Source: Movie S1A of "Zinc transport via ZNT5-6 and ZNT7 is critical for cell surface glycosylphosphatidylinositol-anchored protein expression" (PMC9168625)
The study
The authors ask what the zinc transporters ZNT5-6 and ZNT7, which carry zinc into the early secretory pathway, do in the making of cell surface proteins held by a GPI anchor. They use human cell lines and also medaka fish (Oryzias latipes) in which Znt5 and Znt7 were disrupted by CRISPR/Cas9, alone or in combination. Larvae of the different genotypes are filmed to compare their behaviour.

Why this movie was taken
It is the wild-type (unmutated) control. One whole larva is filmed against a dark background, in a single panel. This is the "A" movie of the pair, without the needle; in the "B" movie a wild-type larva is touched with a fine needle. No marker or reporter is described for this fish, so colours should not be read as a signal. Larvae in the matching figure are 7 to 8 days postfertilization; the age is not stated for the movie itself. The file has 300 frames, of which about 87 are distinct, so many repeat. Frame interval and scale are not given.

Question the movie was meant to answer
What does a wild-type larva do when it is not touched: what are its posture, position and activity over time?

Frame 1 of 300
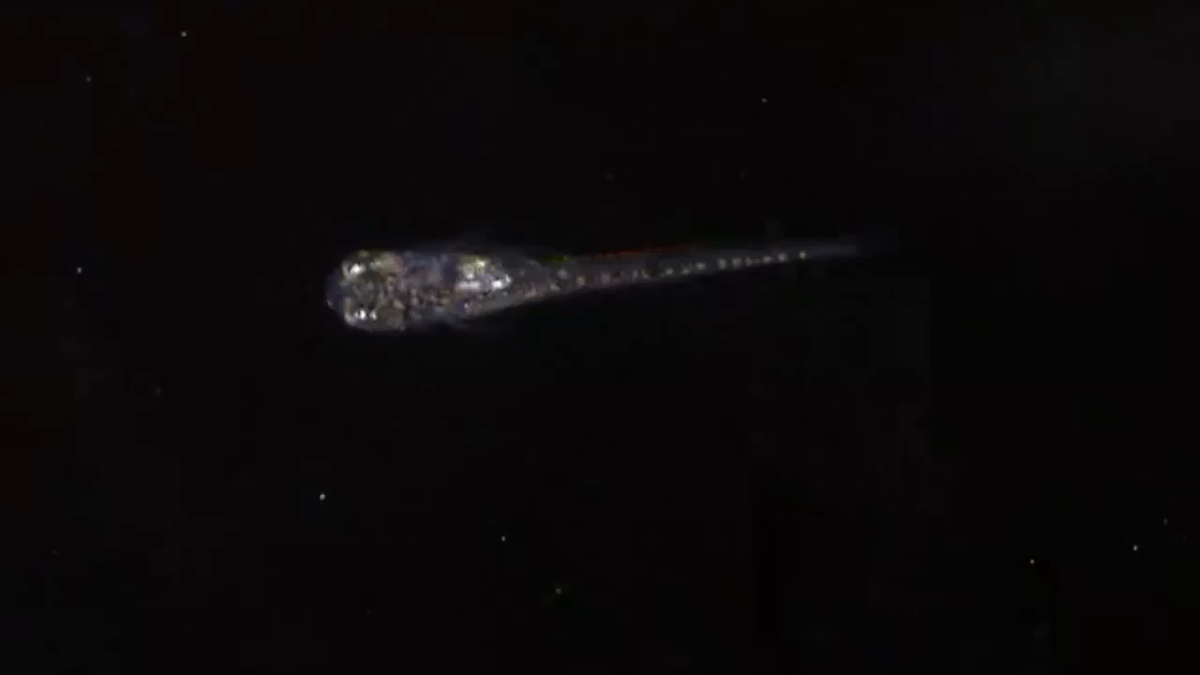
This wild-type medaka larva is at rest or between movements, holding itself upright with its trunk and tail nearly straight. We look down on its back: both eyes flank the broad head, and a single row of reflective spots runs down the dorsal midline of the tapering tail. These are probably leucophores, which line the dorsal midline of the trunk and scatter over the head in medaka near hatching (PMC3974636). The bright patch behind the head is probably reflective tissue over the abdomen and swim bladder. Scattered light makes the contrast, so brightness reports pigment and tissue reflectivity rather than any molecule.

In fish larvae generally, the inner ear senses tilt, hindbrain and spinal circuits set muscle tone and correct roll, and a filled swim bladder offsets body weight. Swimming comes from alternating contractions of the left and right trunk muscles. The pectoral fins also beat during slow swimming, although in zebrafish larvae they seem to move water over the respiring skin more than to push or steady the body (PMC4097112). An upright larva therefore suggests that sensing, motor control and buoyancy are working together, though one frame cannot show how actively it is balancing.

With ZNT5-6 and ZNT7 intact, zinc should reach the early secretory pathway normally. The movie sets the untouched baseline for mutants: does this larva keep its posture, and does it swim spontaneously?

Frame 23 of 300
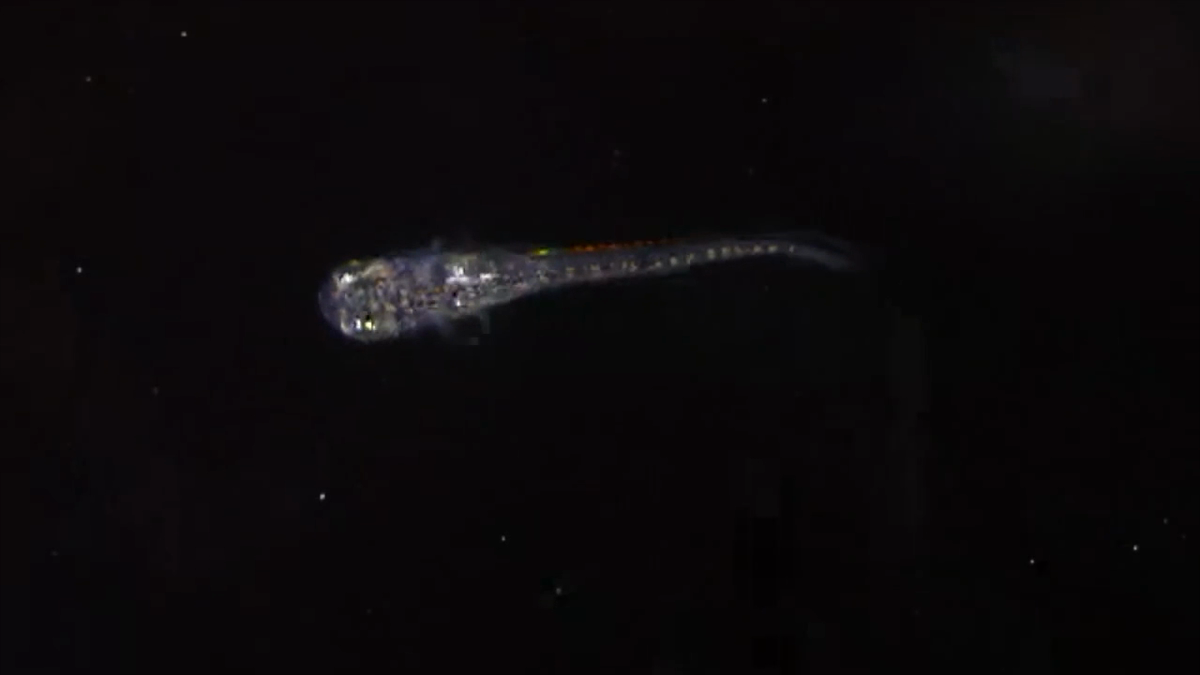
The larva breaks its rest on its own, starting with the pectoral fins and then recruiting the tail. The trunk holds still at first. Then the left fin swings out from behind the head, and shortly afterwards it is folded while the right one is extended. The fins are therefore driven separately, perhaps alternating as in slow-swimming zebrafish larvae (PMC3281131), though one stroke per side cannot establish a rhythm. Each extended fin shows two sharp, nearly parallel lines, probably the two margins of one translucent membrane.

By the end, the tail tip curves left, the head has turned about 6° the same way and the body has edged forward by about 1-2% of its length. Left-side tail muscle is probably shortening while the right side relaxes, as a slow swim or turn begins. The midline spots and abdominal patch also shift relative to the body outline, suggesting a small roll without loss of upright posture.

In other fish larvae, hindbrain and spinal motor neurons drive these fins during slow swimming. With no needle visible, the movement looks spontaneous, though unseen water motion could have prompted it.

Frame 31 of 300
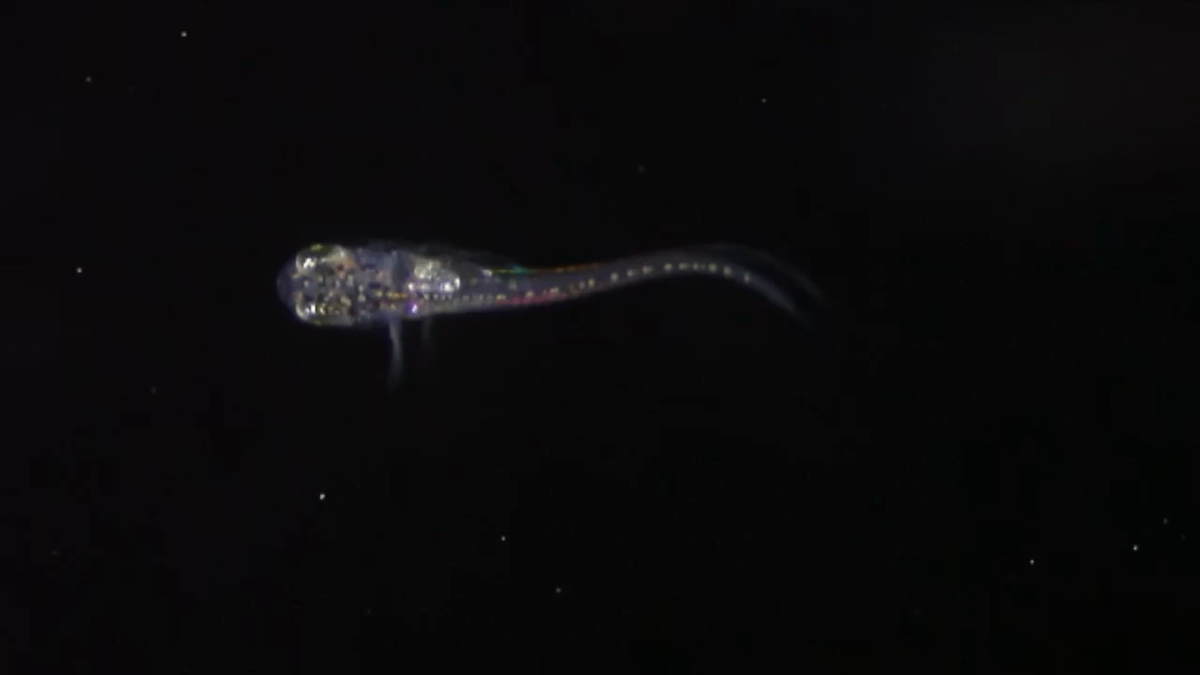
The larva has moved from a tail flick into forward swimming, probably powered by bends passing along the body. The trunk now curves right while the tail behind it curves more deeply left, so left and right muscle blocks are probably active at different levels at once. In fish generally, spinal circuits alternate the two sides and delay activation toward the tail; the bend then pushes water backward. The head has advanced by about 8% of body length and swung about 9° right, undoing its earlier left turn.

The left pectoral fin sweeps out again until it stands nearly perpendicular, while the right appears folded. Left, right, then left strengthens the case for alternating fins. In zebrafish larvae each fin opens as the body bends to the opposite side (PMC3281131), and here the left fin opens as the trunk curves right, although the tail behind bends left. The fins may stir water along the skin rather than add much thrust.

The midline spots now lie nearer the left edge of the trunk and the abdominal patch nearer the right, suggesting a stronger roll. Both eyes still show evenly from above, so the larva keeps its upright posture while swimming.

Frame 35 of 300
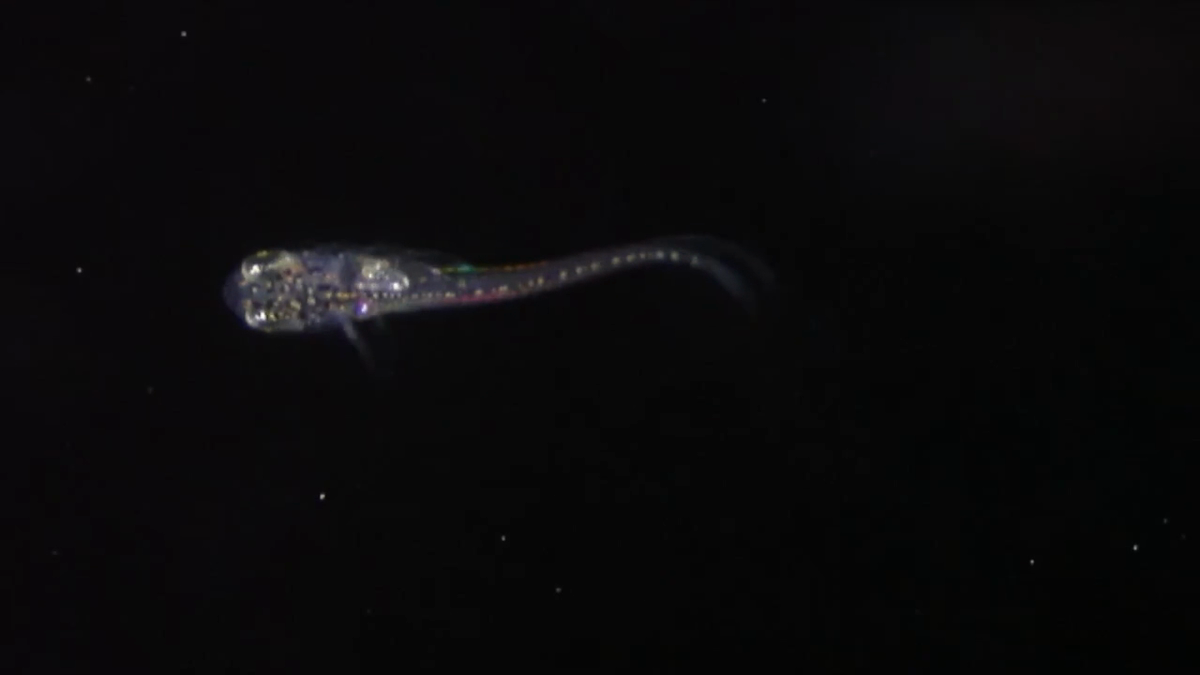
The larva keeps swimming forward unprompted while its left pectoral fin closes. The fin sweeps from nearly perpendicular to slant back toward the tail, probably as adductor muscles pull it in, while the right fin stays folded against the trunk. This stroke need not push the body: zebrafish larvae that lack pectoral fins swim slowly just as well and as steadily (PMC4097112), so the tail is probably the main drive here too. The head advances by about a tenth of body length with little change in heading, as expected if a one-sided fin stroke adds little turning force.

The tail keeps almost the same deep leftward curve, its crest lying only slightly farther back along the body. The tail may be holding its bend as the larva glides, or may have completed a beat between these two views; a travelling wave is therefore not established.

The midline spots remain displaced toward the left side, suggesting a steady lean. The larva stays upright, so propulsion does not upset its balance.

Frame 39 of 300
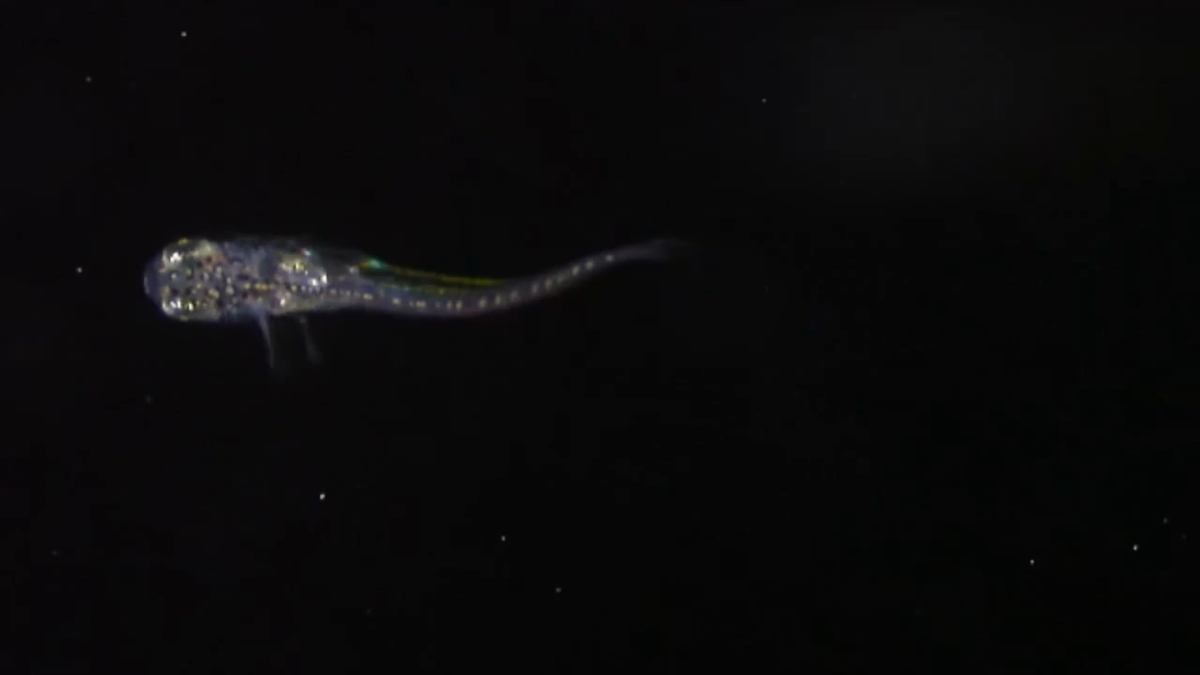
The larva keeps swimming unprompted, and this view supports a bend passing tailward better than the last one did. The right-concave bend that lay in the trunk just behind the abdomen now sits farther back in the tail, while the deep leftward bend has largely left the tail, which straightens toward its tip. I therefore withdraw the suggestion of a held bend during a glide; a travelling wave is again the best reading, although a missed beat between views remains possible. Muscle contraction has probably passed from segment to segment, pushing water backward as the head advances about 15% of body length along nearly the same heading.

The left pectoral fin is nearly perpendicular again, so it has probably been brought forward after its backward sweep. The fainter line behind it is probably the other margin of the same translucent fin, since the earlier extended fins showed the same pair on either side of the body.

The midline spots stay near the left edge and the right flank is exposed, so the larva still leans while remaining upright.

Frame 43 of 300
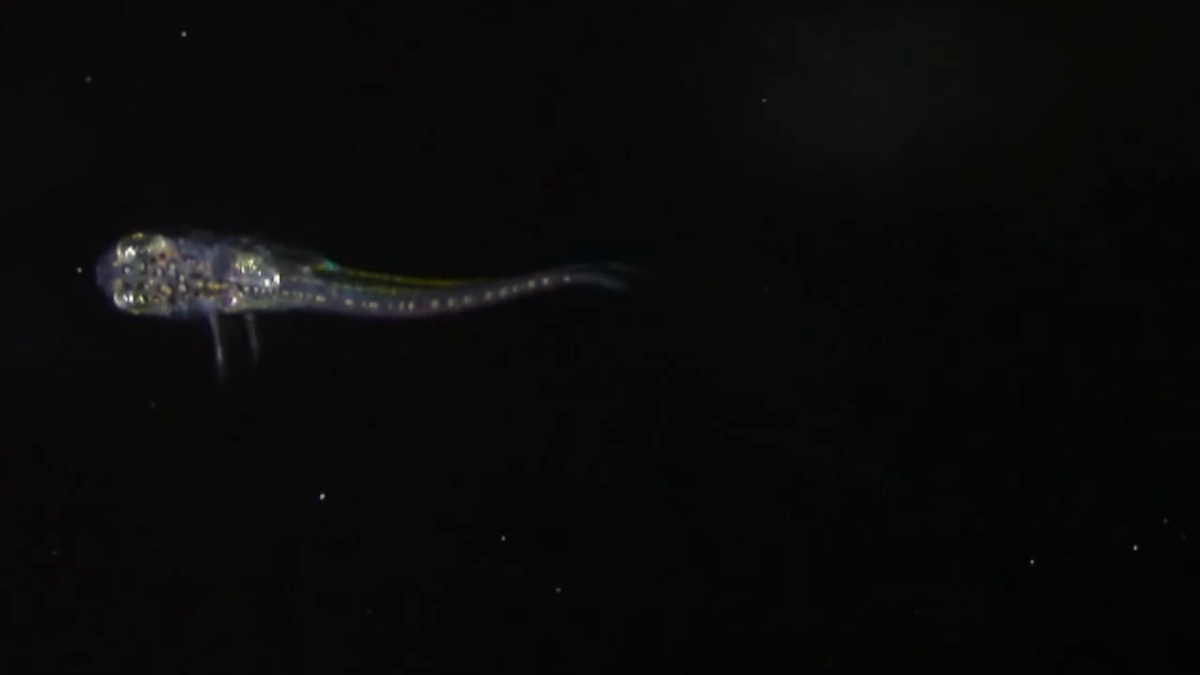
The larva is still swimming forward unprompted, perhaps now coasting with a weaker tail stroke. It advances by about 9% of body length, less than over the last interval, along almost the same heading. The right-concave bend flattens but stays about the same distance behind the head, while the tail end swings back left and its tip begins to curve that way. Right-side muscle is therefore probably relaxing, with left-side muscle or water drag drawing the tail across. This bend shows no clear tailward travel here, so a travelling wave remains only plausible.

The left pectoral fin stays nearly perpendicular and looks sharper, as if held out or caught at the same point of another stroke. The second line behind it is also sharp and keeps pace with the body, as expected for the other margin of the same fin, although a reflection is not excluded.

The larva's lean is unchanged, and it remains upright.

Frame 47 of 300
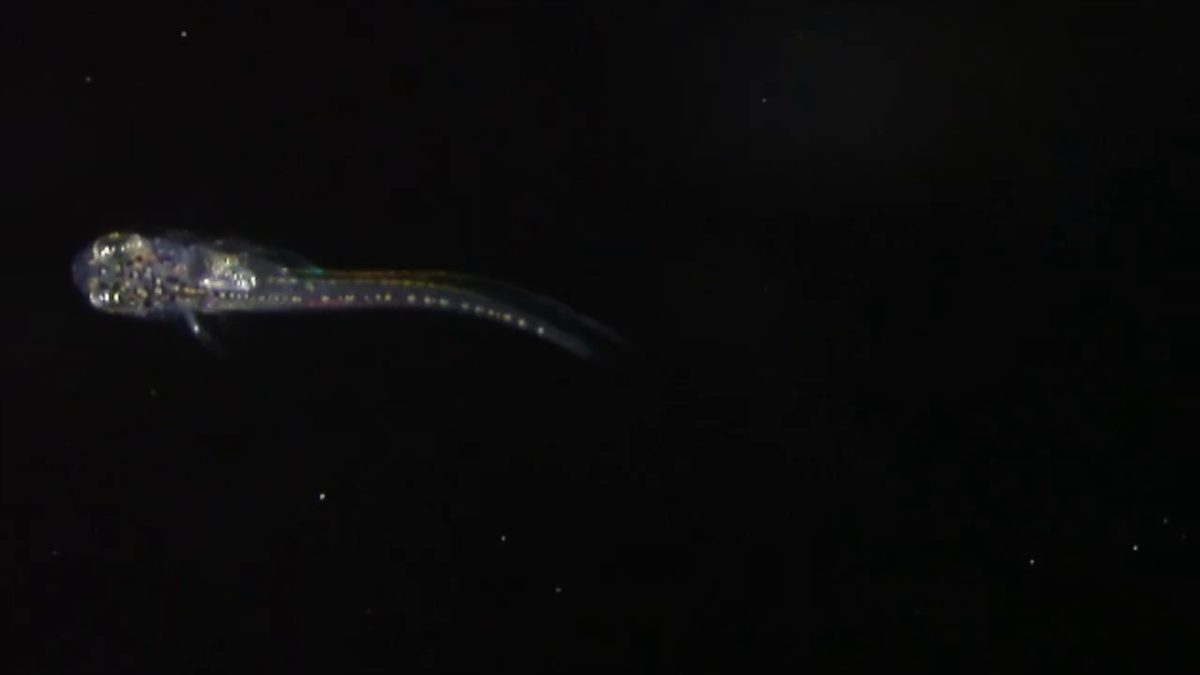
The larva is still moving forward unprompted but is slowing, as it advances only about 5% of body length, roughly half the previous step, along almost the same heading. The picture refreshes at the same spacing across these steps, so the drop is probably real.

The front of the tail straightens while its rear part swings into a broad left curve, so left-side muscle is probably now active there and the right side relaxing, as expected for the next half of a tail beat. This left bend spreads over more of the tail and its crest lies slightly nearer the head than the earlier tip bend, so these two views do not show a wave passing tailward.

The left pectoral fin swings from perpendicular to slant backward, probably another adduction, though it could be folding after steering or braking. The second line disappears with this swing, which favours part of the same fin or its reflection. The lean and upright posture persist.

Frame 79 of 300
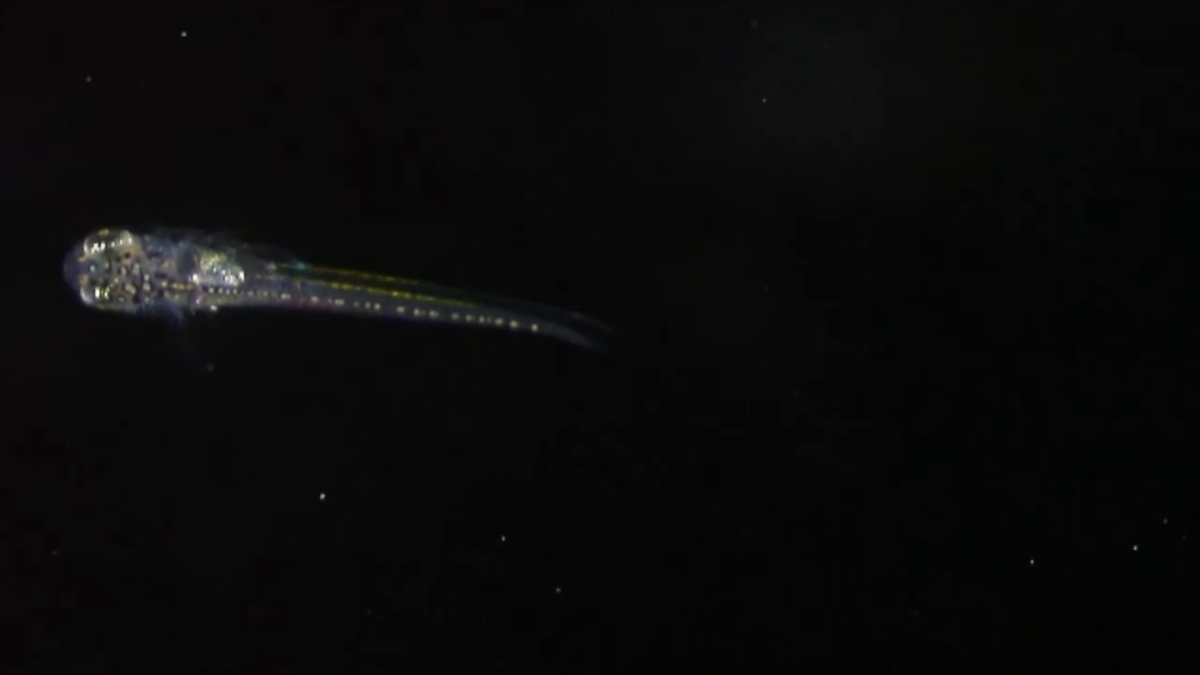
The larva stops travelling and hovers, with its pectoral fins still working after the tail has stopped driving it forward. The tail makes one last sweep to the right, out of its left curve, as the head gains only about 1-2% of body length. The head then holds its place and the tail stays nearly straight, with a slight leftward bend at the tip. Left and right trunk muscles have therefore probably fallen back to low postural tone, which confirms the slowing suggested earlier.

The left fin keeps folding and re-extending, at one point standing nearly perpendicular, yet the body gains no ground. Separate motor commands probably drive fins and tail. These strokes may trim balance and position; in zebrafish larvae, fin beating also stirs water over the skin, which could aid gas exchange.

The second outline returns whenever the left fin is well extended, strengthening the fin-edge or reflection reading. The lean persists without loss of upright posture, so balance does not depend on forward swimming.

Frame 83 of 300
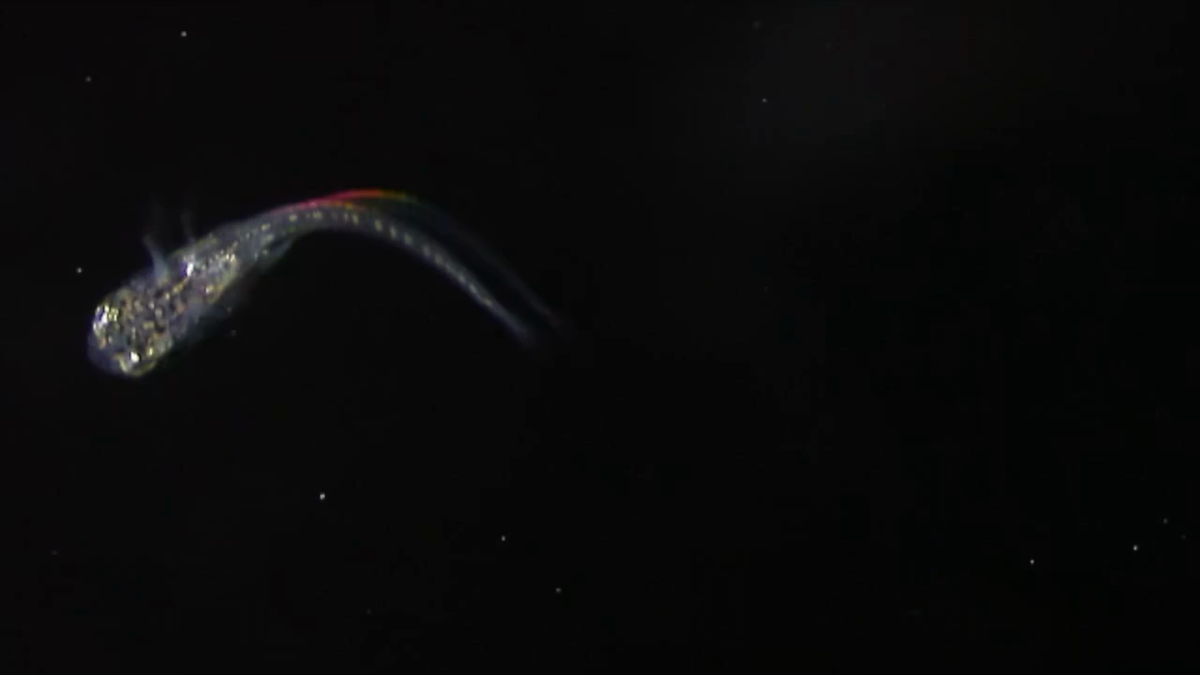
The larva breaks off its hover with a strong, unprompted left turn, probably driven by left trunk and tail muscle shortening together while the right side relaxes. The nearly straight body becomes one broad bend, concave left. The head swings about 40-45° left and the mid-body shifts right, as expected when a floating body bends without a fixed support. The larva mainly reorients and gains no clear forward ground.

In zebrafish larvae, hindbrain neurons that descend to the spinal cord shape the first tail bend of a turn (PMC3752323). A startle response is possible, but no needle or other trigger is visible and the bend is moderate.

The right pectoral fin now stands out while the left appears folded. In zebrafish larvae the fin on the outside of a bend opens during slow swims and orienting turns, whereas short-latency startles do not involve the fins (PMC3281131), so this posture favours a routine turn. The right fin also shows a second line, weakening the opposite-fin explanation. The midline spots lie more centrally over the trunk, so its lean has eased, although the tail still exposes its right flank. The larva stays upright.

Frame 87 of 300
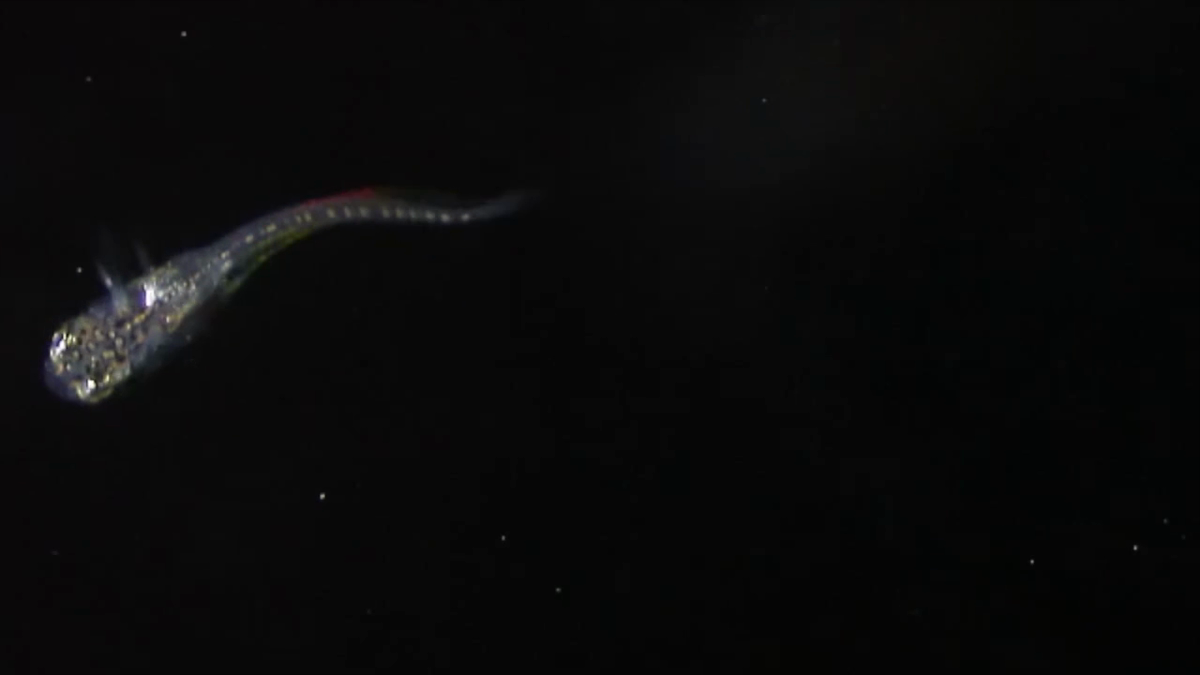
The larva turns its left bend into forward thrust, completing a spontaneous turn by swimming off in the new direction. The tail sweeps right, out of its leftward hook, and its tip now curves slightly right. The head advances about 9% of body length along its new heading, with almost no further rotation. Right-side muscle in the rear tail has probably taken over as the left side relaxes, though elastic recoil and water drag could help. The remaining left-concave bend is shallower and lies farther back from the head, which supports a tailward-travelling wave, though a missed beat is possible.

In zebrafish escapes, a tight bend is followed by a powerful counter-stroke; this modest advance better fits a routine turn, but without a time scale a weak startle cannot be excluded.

The right pectoral fin stays extended, perhaps steadying the heading, while the left appears folded. The tail's right flank is less exposed and the midline spots run more centrally, so the lean has eased there too. The larva remains upright.

